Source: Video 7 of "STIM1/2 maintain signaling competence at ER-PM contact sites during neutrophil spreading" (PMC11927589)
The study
The authors delete the calcium-regulating proteins Stim1 and Stim2, which sit in the endoplasmic reticulum, in the myeloid cells of mice. They compare calcium signals, actin and cell shape in mutant and control neutrophils settling on a solid surface.

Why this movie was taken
It shows the mutant cells (Cebpa cre/+; Stim1 fl/fl; Stim2 fl/fl), filmed under the same conditions as the control cells of Video 6. Bone marrow cells were plated on weakly adhesive poly-L-lysine and imaged by transmitted light (DIC, 63x), so grey levels show relief and there is no fluorescent marker. In this assay neutrophils were identified afterwards by Ly6G staining, which is not shown, so some cells in view may not be neutrophils. Single panel. The stated frame interval is 2 s; the printed clock runs from 00:00 to 19:56, read here as min:s. Scale bar 15 µm. The temperature of this recording is not stated.

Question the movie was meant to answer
How do neutrophils lacking Stim1 and Stim2 behave and change shape when they meet the surface, and do they spread on it?

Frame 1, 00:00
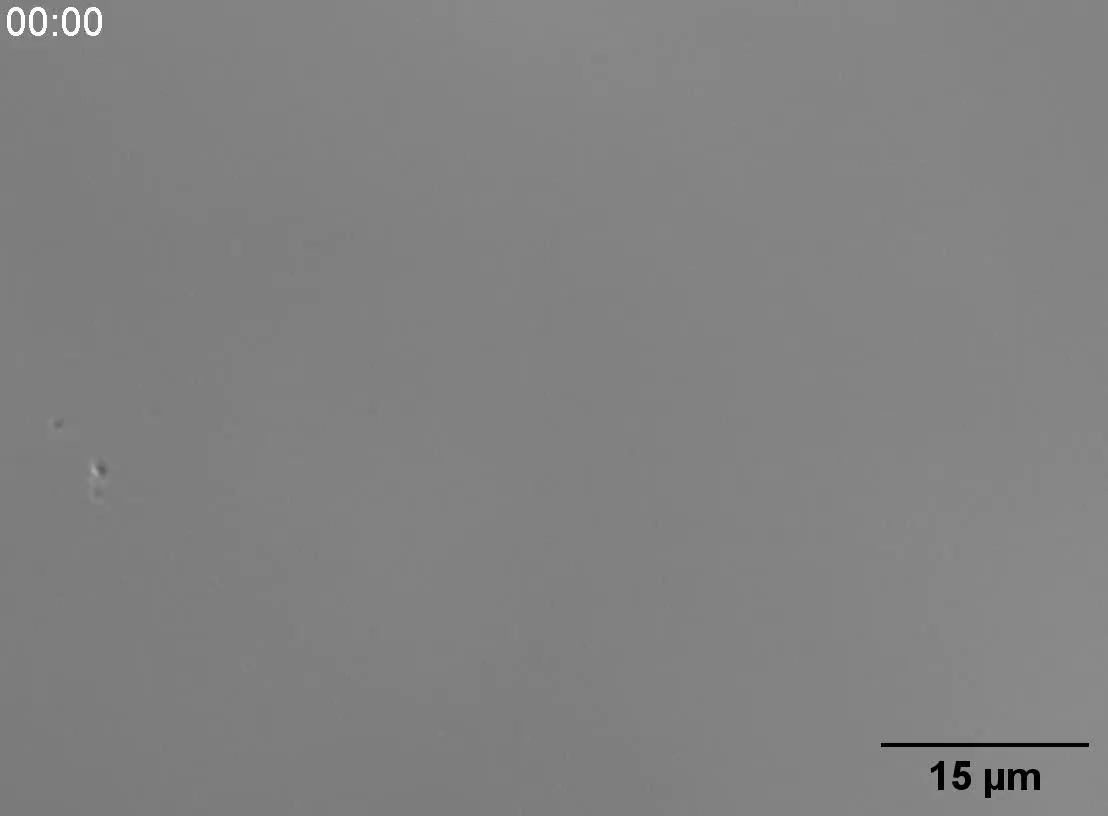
Neutrophils are short-lived myeloid cells that must turn contact with a surface into adhesion and shape change within minutes. When calcium stores in the endoplasmic reticulum empty, Stim1 and Stim2 sense the drop, move to junctions with the plasma membrane and open Orai channels. In other work on neutrophils, this store-operated calcium entry supports integrin activation, actin remodelling, the oxidative burst and degranulation. These cells lack both sensors, so refilling of the stores and sustained calcium entry should be strongly impaired, although release from the stores may persist. Poly-L-lysine holds cells mainly by charge, attracting their negatively charged surface without offering a specific integrin ligand. Any flattening beyond passive sticking would therefore probably need the cell's own actin to push the membrane outward. The experiment asks whether mutant cells can still do this.

At time zero no cell has reached the surface in this field. The substrate is bare apart from a few particles about a micrometre or less across, far smaller than a neutrophil (roughly 7–10 µm when round) and probably debris. The recording thus starts before contact, so cells that settle here can be followed from their arrival, and nothing can yet be said about the mutant phenotype.

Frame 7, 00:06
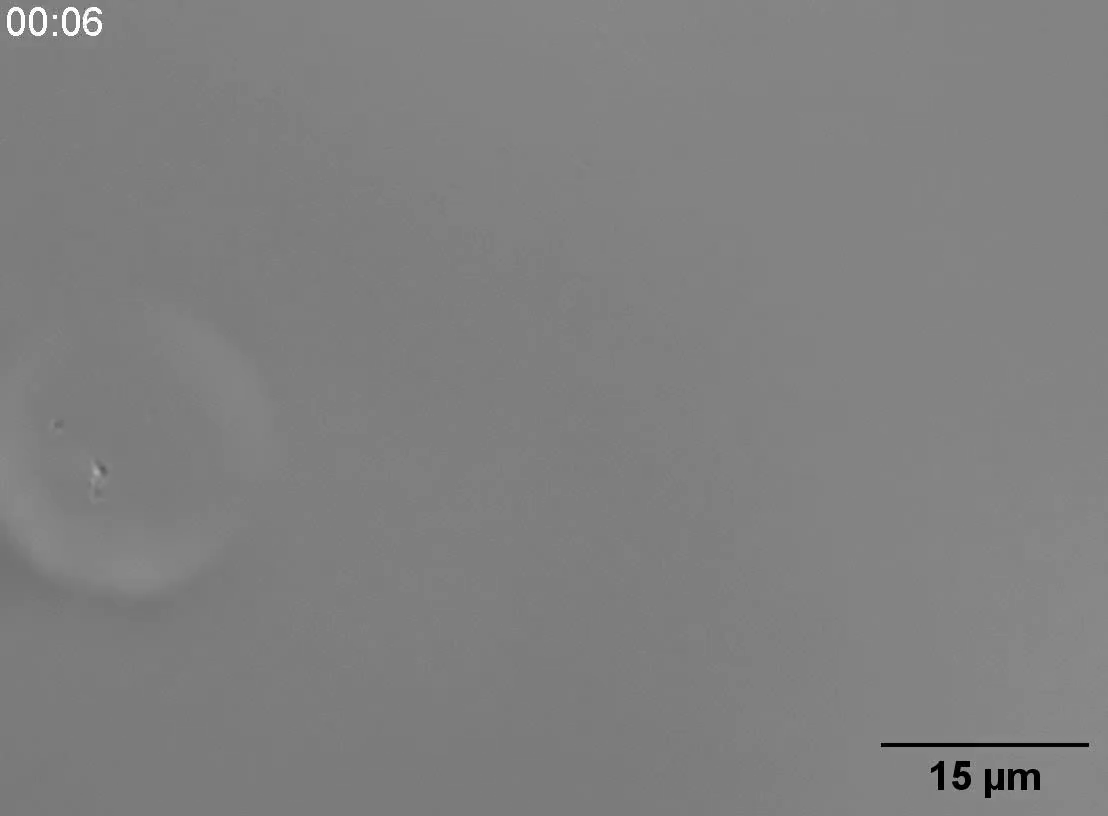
A first cell is arriving by sinking out of suspension, still carried by gravity and fluid flow rather than by any activity of its own. A faint, blurred ring appears at 00:04 and becomes tighter and better defined by 00:06, while the particles on the substrate stay sharp inside it. The cell is therefore above the surface and approaching it. The ring, about 20 µm across, is its defocused outline, so it should not be read as a spread cell or a lamellipodium.

The cell also drifts sideways by about 6 µm in 2 s, roughly ten times faster than neutrophils usually crawl, which fits residual flow in the medium and shows that it is not yet anchored. Sinking at a few micrometres per second, as expected for a cell this dense, it should touch down within seconds. Adhesion and any calcium-dependent response to the surface have probably not begun, so the mutant phenotype remains untested. Its cell type is also unconfirmed.

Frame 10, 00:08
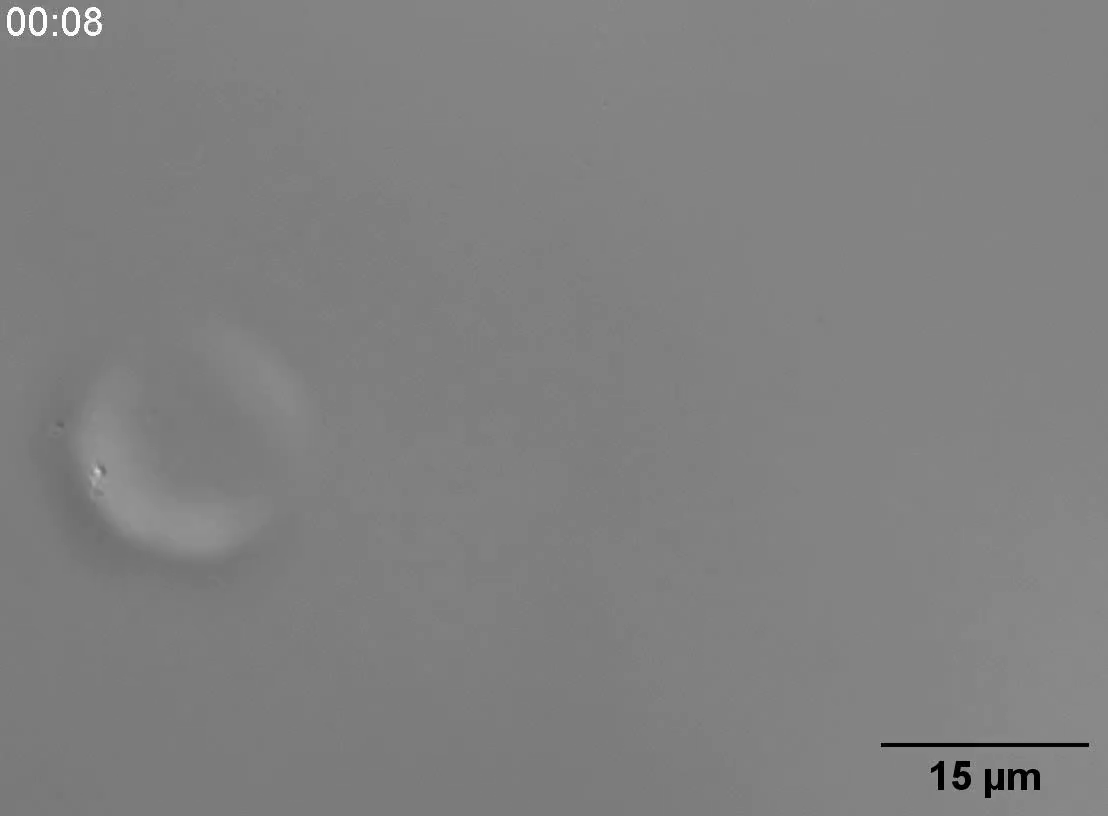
The cell is still sinking and drifting, and is not yet held by the poly-L-lysine. Its defocused outline tightens from about 21 to 17 µm across and gains contrast within 2 s. This fits a rigid, roughly spherical cell coming closer to the focal plane, not a cell contracting. The outline is still about twice the width expected of a round neutrophil, so contact is unlikely.

The cell has also been carried about 4 µm sideways, while the particles on the substrate stay in place and sharp as its outline sweeps across them. That supports the cell passing above them. The drift is somewhat less than the earlier 6 µm, perhaps because fluid moves more slowly near a wall, but this one step cannot separate that from uneven flow or the first weak attachment.

No protrusion or flattening can be made out at this defocus, so the effect of losing Stim1 and Stim2 remains untested.

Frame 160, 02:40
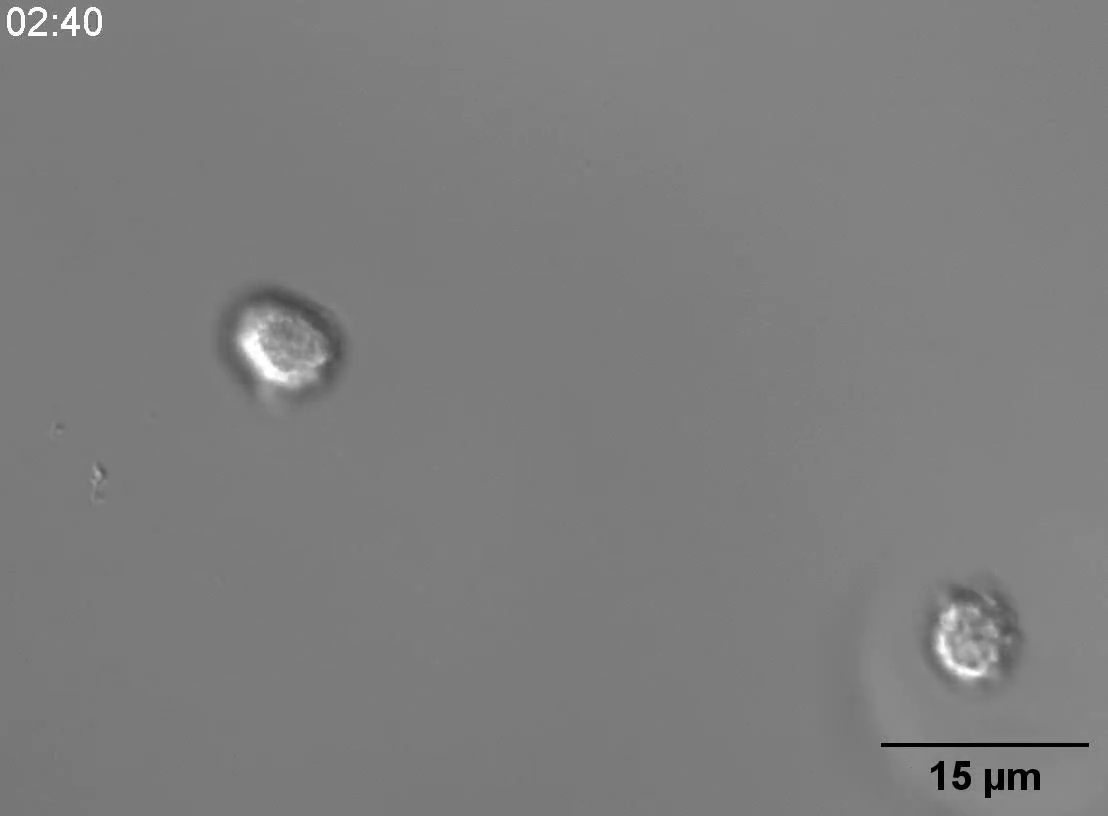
Two cells have now settled and are held on the poly-L-lysine, and both reshape their surfaces without spreading. The first is the cell seen sinking: it comes into focus by about 00:20 and then shifts only about 1–2 µm in two minutes, so the flow no longer carries it. The second is still a blur at 00:42, is in focus by 00:48 and also stays put. Capture therefore takes only seconds.

The first cell is already angular when it comes into focus, so part of its shape predates any slow response to the surface. It then shows a pointed extension beside a rounded lobe at 01:00–01:24, and draws in to a compact oval by 02:14, with a faint stubby foot by 02:38. The second keeps a rough surface with small, changing projections. This suggests that local actin protrusion and cortical contraction still work without Stim1 and Stim2, although rolling or tilting could account for some of the change.

Neither footprint grows: both remain about 6–8 µm across, with no flat lamella. Impaired calcium entry could limit spreading, but these cells have had only about two minutes of contact, and delay or weak adhesion would look the same. A faint, broad ring beside the second cell is probably another cell still in suspension, not a lamella.

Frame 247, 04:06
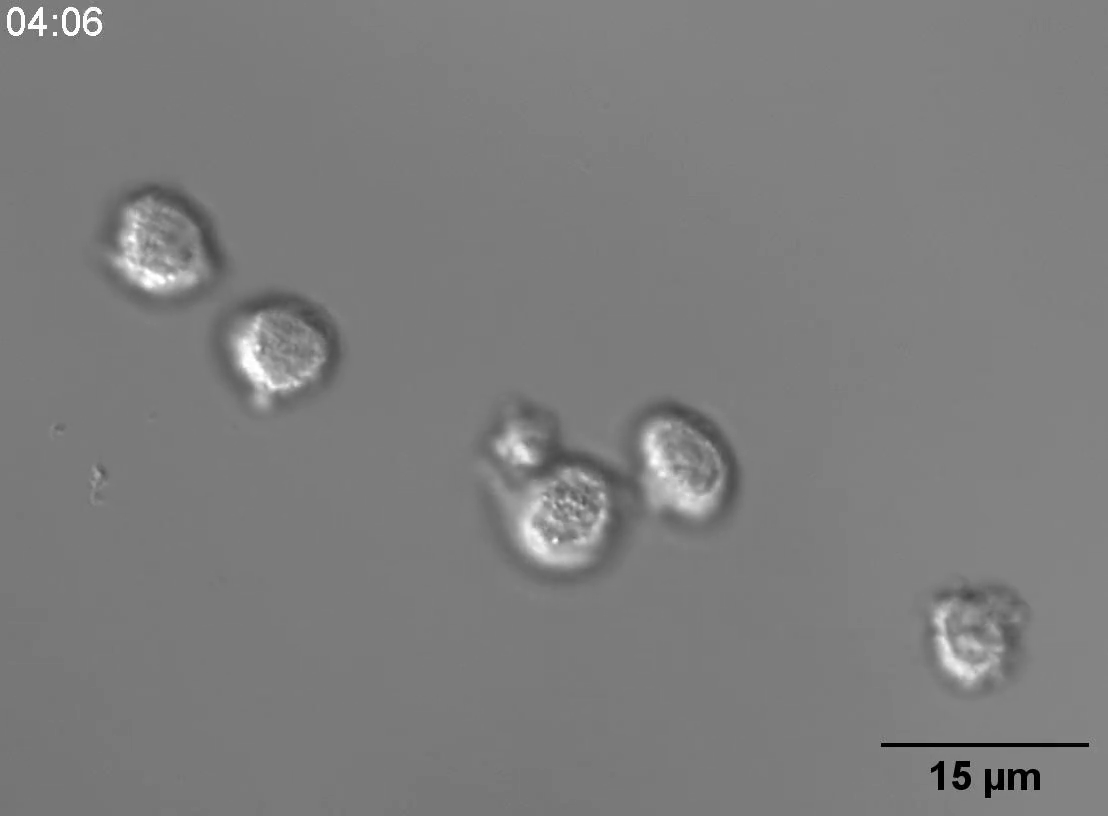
More cells are settling, and the mutant cells stay anchored and change shape without flattening into a lamella. An oval cell has landed by 02:54. A coarsely textured cell sinks beside it and is in focus by about 03:14, and another resolves beside the first cell by 03:34. All then hold their places to within a micrometre or two, so poly-L-lysine seems to capture these cells readily.

The coarsely textured cell brings a small body of about 4 µm down with it. That body is already at its side at 03:10, still blurred above the plane of focus, and sharpens near the substrate only around 03:50. It therefore did not grow out after contact; it is probably a fragment or a small cell that travelled with it. From about 03:28 the coarse cell pushes out a smooth, rounded lobe, which becomes a broad crescent along its edge by 04:06. This could be a pressure-driven bleb or a raised actin-rich fold.

The second cell's projections grow more ragged on one side, and the first keeps a stubby foot about 1 µm wide. After more than three minutes of contact, both remain about 7 µm across. Surface remodelling thus persists while spreading is absent so far, but only the control can show whether that reflects Stim loss.

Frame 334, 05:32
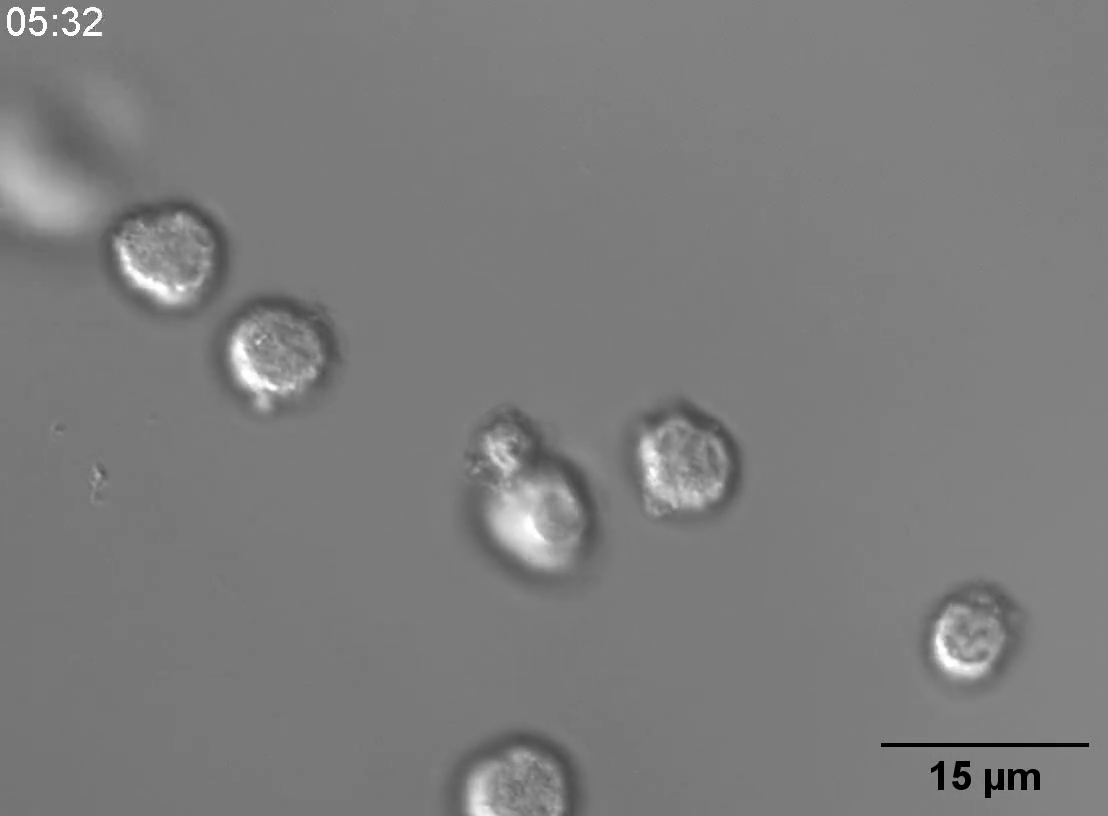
The coarsely granular cell pushes out smooth lobes and refills them, while its neighbours stay compact. A lobe facing the oval cell lies beyond an arc at 04:16 and is invaded by granules by 04:34; a new granule-free lobe bulges from the flank opposite the oval cell by 05:04. Clear lobes that later fill favour blebbing, in which cortical pressure drives cytoplasm into weakly anchored membrane, over an actin fold. From about 05:20 to 05:28 the granules slip out of view, leaving a smooth, rounded knob, while the neighbours and the substrate particles stay sharp. The cell has therefore probably lifted or tipped its granular body above the plane of focus and rests on a narrow contact. The unusual texture leaves its cell type open. The small body stays attached and grows fine projections.

The second cell loses much of its ragged fringe and rounds up at about 6 µm; its curved internal contours suggest a lobed nucleus, as in a neutrophil. The oval cell becomes rounder and rough-edged. The first cell, about five minutes after landing, keeps its foot and remains 7–8 µm wide. The focus is on the substrate here, so a skirt around these cells should show, and none does. Shape change continues without Stim1/2, but still without spreading. Another cell settles from 04:50.

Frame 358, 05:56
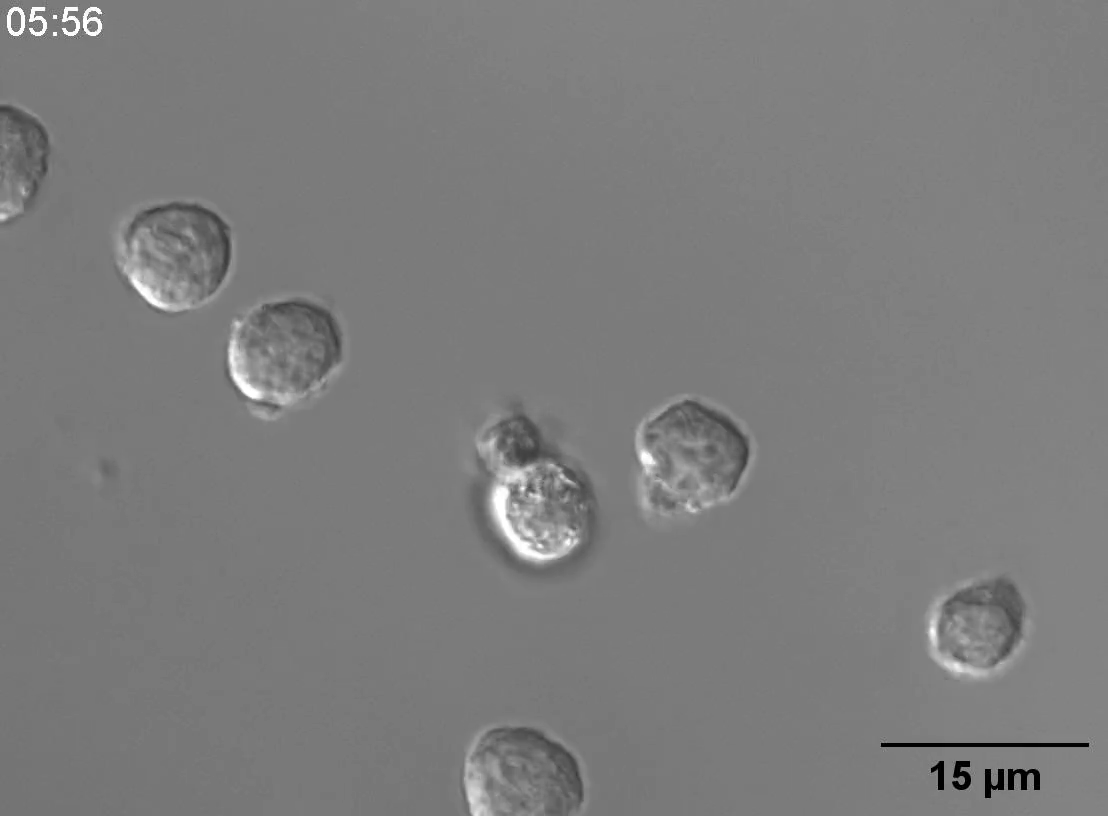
The mutant cells remain rounded rather than spread, and another one settles in this interval. It is a blur at 05:32, resolves at the field edge by 05:36 and then holds its place, so capture by poly-L-lysine takes only seconds.

The abrupt, simultaneous change in every cell between 05:48 and 05:52 is a refocus, since the substrate particles blur as the cell outlines sharpen. The new plane lies higher and shows smooth, convex bodies. The first cell and its neighbour are about 8 µm wide here, as expected of cells resting on a small contact area. The first cell's foot appears as a thin membrane flap low on its side. Just before the refocus, with the substrate still sharp, neither cell had a skirt.

The second cell is the one clearly remodelling: it pushes out a blunt cap on one flank from about 05:40, and the cap survives the refocus, so local protrusion probably continues without Stim1/2. The oval cell keeps a small ragged flap.

The granular cell's granules reappear as the plane rises, which confirms that its granule-filled body sits higher than its neighbours above a smooth base. Such a perched cell is easily tipped, so some of its apparent shape change may be passive.

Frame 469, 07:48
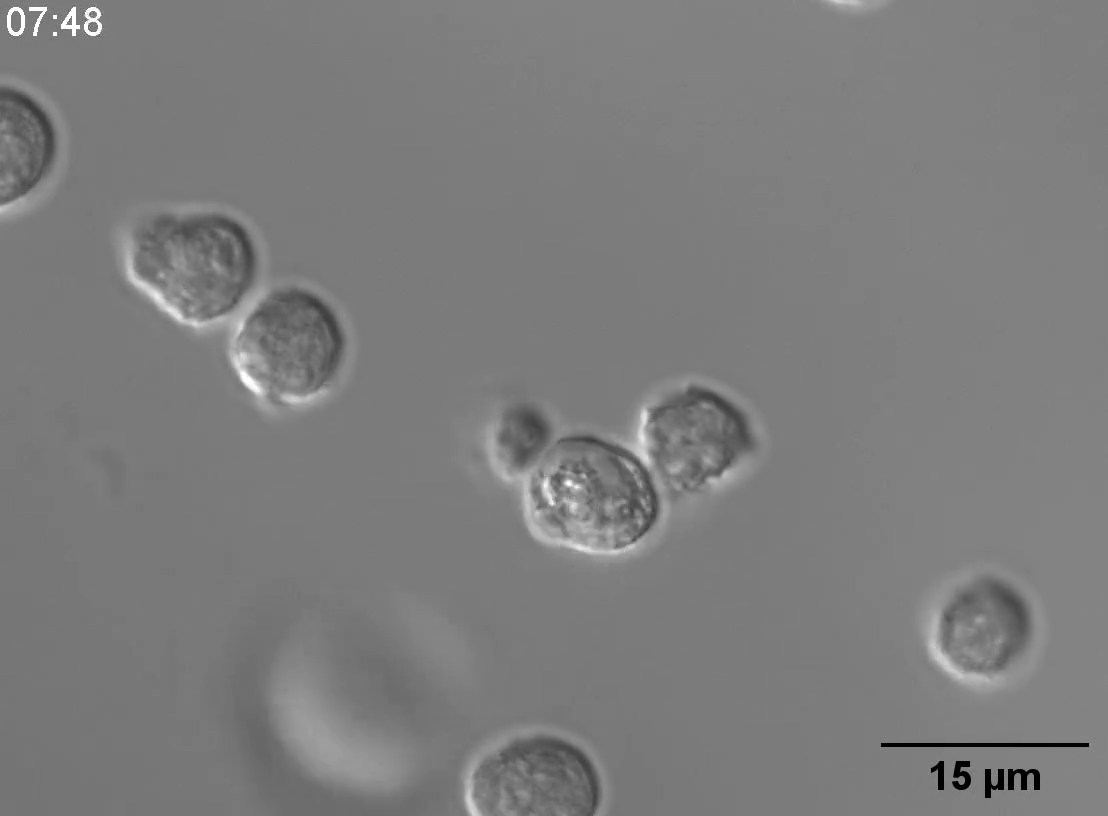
The granular cell now blebs unmistakably, first on one side and then on the other. By 06:34 a clear lobe bulges beyond a sharp arc that bounds the granules; it swells by 06:42 and granules have moved into much of it by 06:52, leaving a clear rim, consistent with membrane lifting off the cortex under pressure. Between 06:58 and 07:06 the body moves toward the oval cell as a second clear lobe bursts from the opposite flank, and granules fill that one by about 07:24. The cell is thus stretched between two blebs in turn, and ends pressed against the oval cell, about 2–3 µm from where it began. The small body stays behind, so it is separate. Contractile pressure probably powers this, but the cell's identity is unconfirmed, so it cannot speak for neutrophils.

The first cell's neighbour grows a side lobe, reaching about 9 µm long, and the oval cell stays angular and ragged. The second cell loses its cap and looks rounder. A second upward refocus at 05:58 leaves the substrate out of view, so these outlines describe cell bodies above it. At that level none forms a flat lamella, even after about seven minutes for the first two; a thin skirt at the substrate could be hidden. Lost calcium entry could explain poor spreading, as could weak adhesion.

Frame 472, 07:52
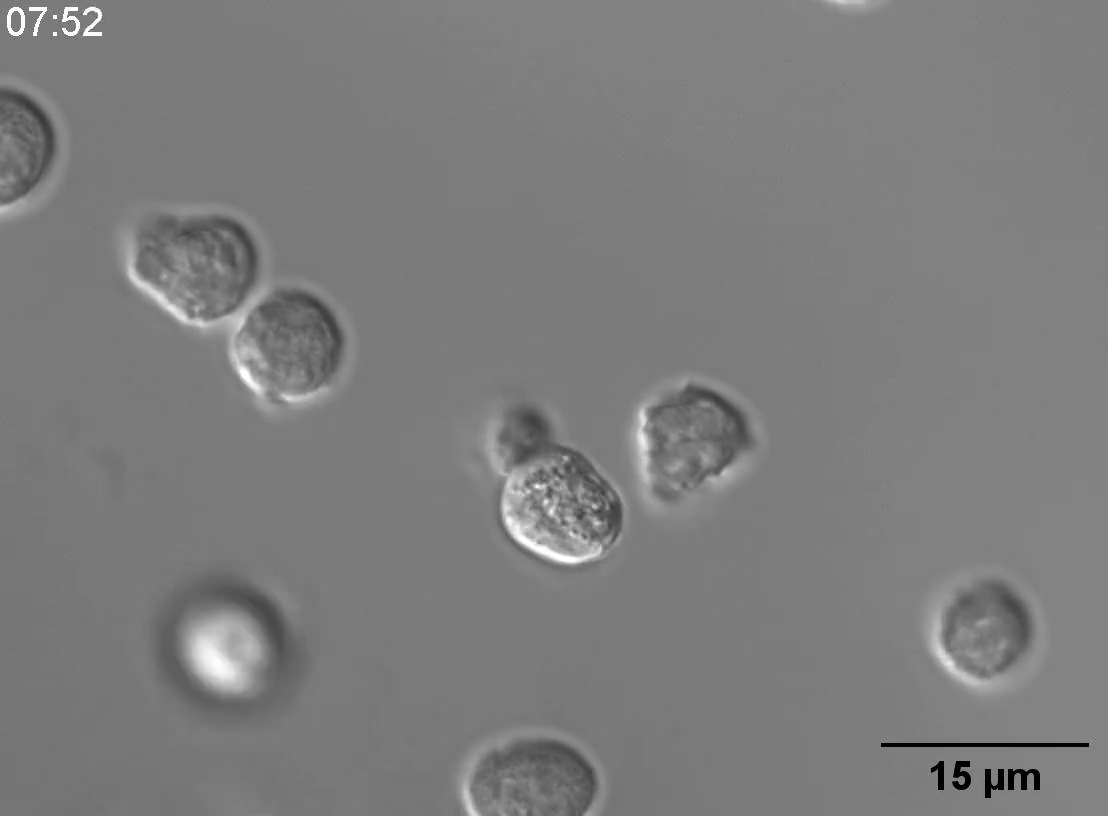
The granular cell breaks contact with the oval cell and jumps back about 2 µm against the small body, nearly all of it between 07:48 and 07:50. That is far faster than crawling, and its clear rim and granule pattern change in the same step while its neighbours stay fixed and in focus. The cell has therefore probably rolled or tipped on a small, weak attachment rather than migrated, so some of its earlier shape change and its shift toward the oval cell may also have been passive rolling.

Flow could have dislodged it: a newly sinking cell, whose defocused ring tightens from about 20 to 10 µm, drifts about 9 µm in a roughly similar direction. Recoil as the cell–cell contact parted is another possibility. The oval cell's facing corner juts about 1 µm into the vacated space, which could be release from compression or a pulled-out fold.

The other settled mutant cells do not visibly change and remain unspread.

